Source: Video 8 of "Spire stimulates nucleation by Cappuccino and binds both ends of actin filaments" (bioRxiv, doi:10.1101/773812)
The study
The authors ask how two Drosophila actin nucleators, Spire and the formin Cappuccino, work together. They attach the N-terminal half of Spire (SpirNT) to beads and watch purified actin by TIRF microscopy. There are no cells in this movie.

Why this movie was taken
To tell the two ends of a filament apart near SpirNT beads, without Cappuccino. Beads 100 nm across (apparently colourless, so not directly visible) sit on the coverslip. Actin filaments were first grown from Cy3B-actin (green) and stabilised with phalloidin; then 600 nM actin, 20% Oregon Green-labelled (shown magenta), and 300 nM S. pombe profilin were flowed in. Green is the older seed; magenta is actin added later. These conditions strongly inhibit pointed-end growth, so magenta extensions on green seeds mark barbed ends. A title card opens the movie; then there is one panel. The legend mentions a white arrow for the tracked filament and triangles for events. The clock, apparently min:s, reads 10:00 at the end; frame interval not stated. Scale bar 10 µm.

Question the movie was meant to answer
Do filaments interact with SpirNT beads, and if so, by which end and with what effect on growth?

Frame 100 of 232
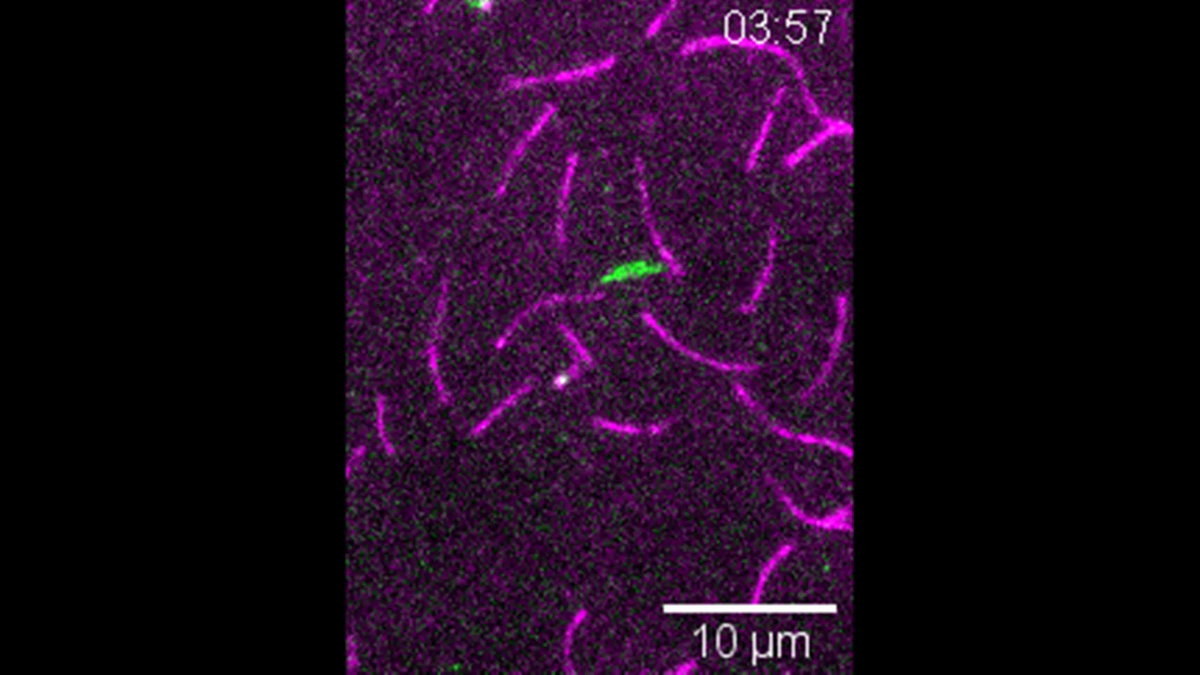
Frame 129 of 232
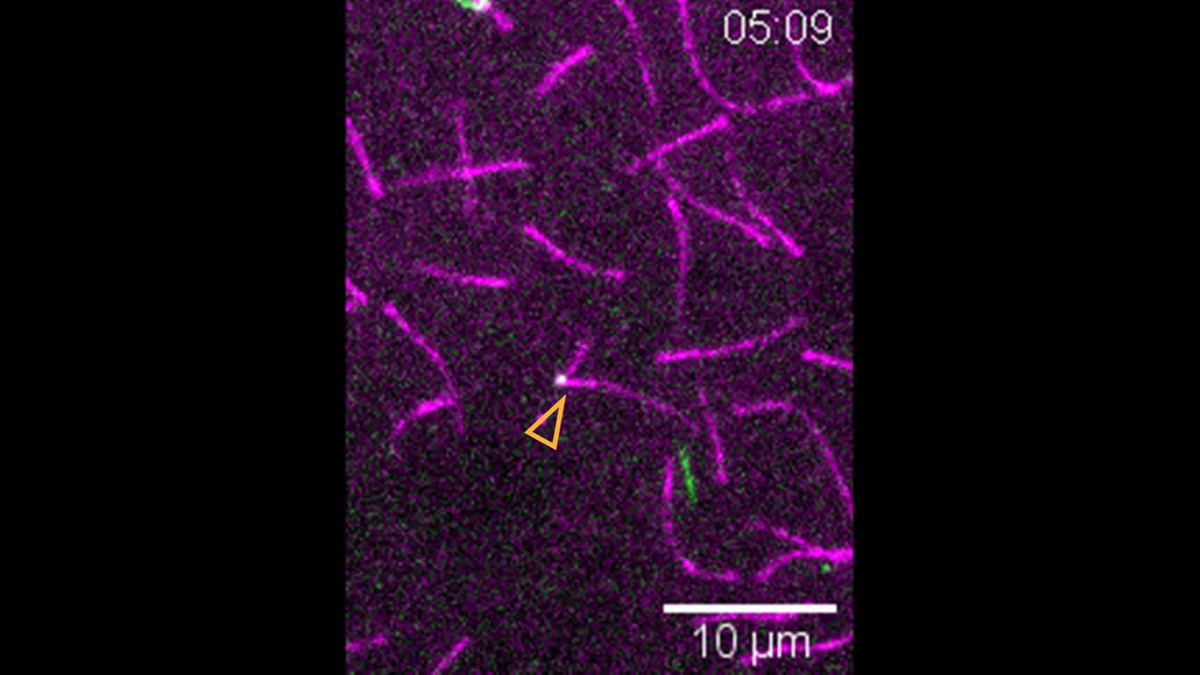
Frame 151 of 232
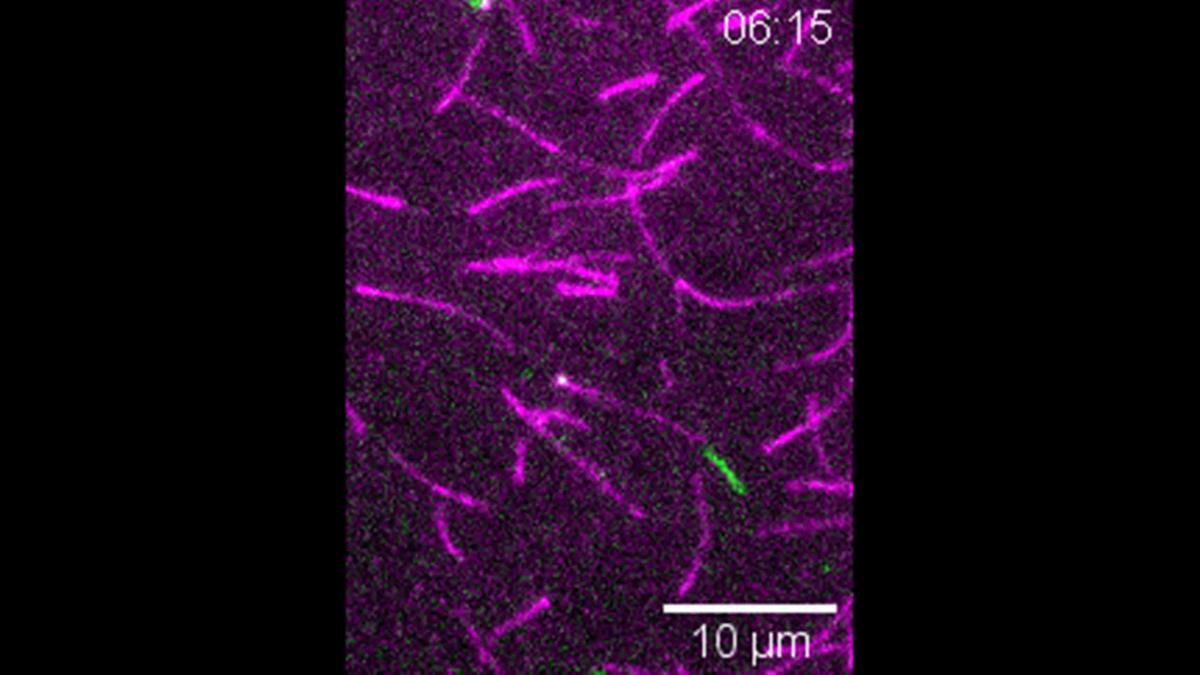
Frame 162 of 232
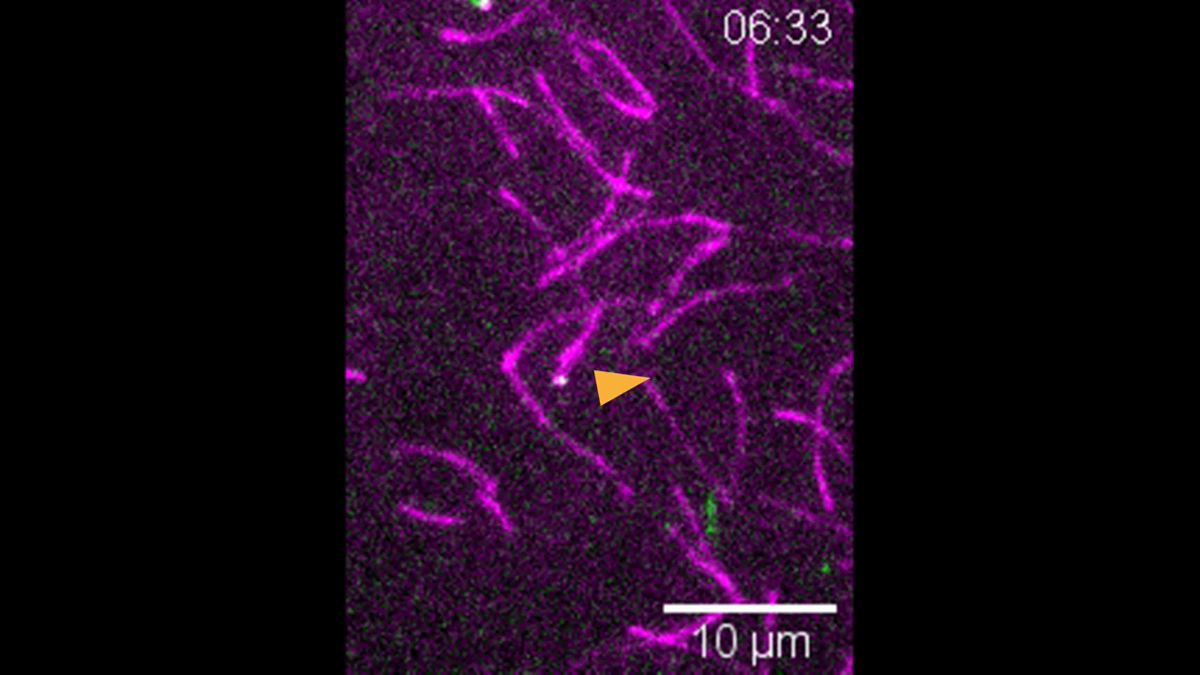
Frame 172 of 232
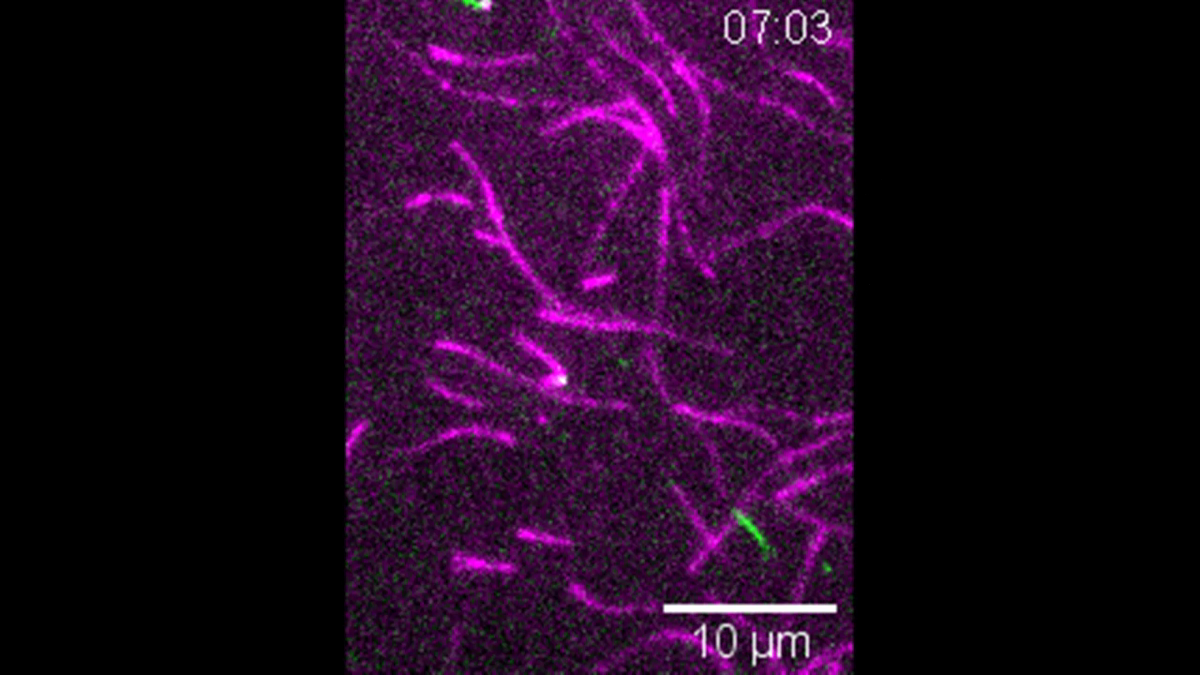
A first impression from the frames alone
One site holds a stalled, seed-marked barbed end while another filament grows outward from it. Seen: the stub keeps its base on the spot and lengthens from about 1 to 4 µm between 03:48 and 06:03. From 05:00 to 06:21 the tracked filament's Oregon Green tip sits on the same spot, and its segment stays near 9-10 µm. Established: with profilin-actin, elongation should be at barbed ends, and a free end here adds about 1 µm per minute. Inference: the stub's barbed end points outward, so SpirNT on one bead, or a small cluster, would hold a pointed end and cap a barbed end at once. A bead doing both could join filaments head to tail. The alternative is that the stub inserts subunits at a barbed end held on the bead.

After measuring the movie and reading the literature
One Spire spot holds opposite actin filament ends
At one Spire-coated spot, in one movie, the fast-growing end of one actin filament was held and stalled while a second filament grew outward at normal speed, but the spot is too large to be shown to be a single bead.

What cannot be settled comes first. The second filament has no end label, the beads are not labelled, and no mark was bleached into it. So which end it holds to the spot, and whether the spot is one bead, are inferred. The count is one seed-marked episode at one spot in one movie.

Spire has been reported to bind both ends of actin filaments. This preprint puts its N-terminal half on beads and concludes that it does: beads retain pointed ends of filaments they nucleate, and neighbouring beads catch and cap barbed ends. The finding asks whether one site does both at once.

The arrangement is there. From 03:45 a short magenta filament stands on the immobile spot and lengthens from 1.2 to 3.8 um at 1.17 +/- 0.03 um/min, the free barbed-end speed in this movie. At 05:00 the seed-marked filament docks on the same spot by its magenta, barbed end and stays until 06:21. The paper's kymograph shows that it stalls; my own noisier tracing does not prove this. The stub is unaffected: 1.19 um/min before, 1.12 during. A minute later the same spot carries a dimming filament of about 4 um and a new stub growing at 1.28 um/min, but neither has a marked end.

The stub's outer part is 1.5 times brighter than its inner part in 11 of 11 frames, as expected if fresh subunits join at the tip. The captured filament shows the opposite gradient. Two tests do not help: the base-fixed pattern wins in only 79% of resamples, and the second stub has no bright tip. The authors' 10 of 10 examined SpirNT-bead filaments grew barbed end out, so pointed end in remains the likelier reading.

One bead is doubtful. The spot is wider than compact green spots in the same movie, with a constant long axis, even when no pixel is saturated. Two beads about 0.4 um apart would fit, and so would one bead with a Cy3B-actin remnant, which the protocol allows. The green signal does not drop when the stub leaves, so the stub did not carry a visible seed away.

Fig. 4A and Video 8 already report the capture, Fig. 3 the retention. What is left as new is their coincidence at one unresolved site, without interference. With many SpirNT molecules on a bead this is expected, and none of the four other movies opened can test it. Head-to-tail joining is a geometric possibility only.

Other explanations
1) Two or more touching beads, one for each end: about 0.4. For: spot sigma 4.4 x 3.4 px at fixed angle, against about 2.4-3.3 px for compact spots. Against: both axes pass within about 100 nm of the centroid; a Cy3B-actin remnant on one bead would also broaden it. This would be the paper's 'neighbouring beads' at very short range.
2) Stub rooted in a leftover Cy3B-phalloidin fragment at the site: about 0.1. For: spot is green and beads polymerise Cy3B-actin first. Against: green does not fall when the stub leaves.
3) Insertional growth of the stub at a barbed end on the bead: about 0.07. For: bootstrap does not exclude it (21%) and the second stub lacks a bright outer end. Against: first stub's bright outer end; no formin; SpirNT stalls the captured barbed end.
4) Chance overlap of the captured filament with the spot: below 0.03; tip stays 81 s while the filament swings.
5) TIRF height dimming the stub base: may contribute, but the captured filament has the opposite gradient there.
Rivals 1 and 2 can hold together with the best explanation for the site, so the figures do not sum to one.

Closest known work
Nearest: source preprint 10.1101/773812 (opened). Same beads, both activities; new here is only that both occur at one optically unresolved site at the same time, with the growth of one filament unaffected.
PMC3934834 (opened, passages only): Nt-Spire caps barbed ends, modelled on Rab11a vesicles; no pointed-end retention at the same site in those passages.
PMC9674292 (opened, passages only): VopF/L tandem-WH2 proteins at pointed ends, barbed-end association discussed; not Spire, no two-filament site in those passages.
PMC5753033 (abstract only): clustered WASP-family WH2 proteins speed elongation; different activity.
Namgoong 2011 and Burke 2017 known only through the source's discussion.

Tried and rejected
Straight-ray tip detection fails on the bending tracked filament; least-cost tracing to the seed is too noisy for a rate. Geodesic length of the second captured filament is corrupted by crossings. First reference-spot fit failed and was redone. Saturation as the cause of the broad spot was tested and rejected: shape is unchanged with no clipped pixels. One reference spot ('below') broadens and becomes unusable in frames 109-147, so compact-spot sizes come from other stretches. A stub seed leaving with the stub was tested and not seen. Whether the released stub is the filament recaptured near frame 162 cannot be decided: identity is lost between frames 149 and 162. Changes from my first version: one-bead probability lowered from 0.65 to 0.3 and the second episode weakened.

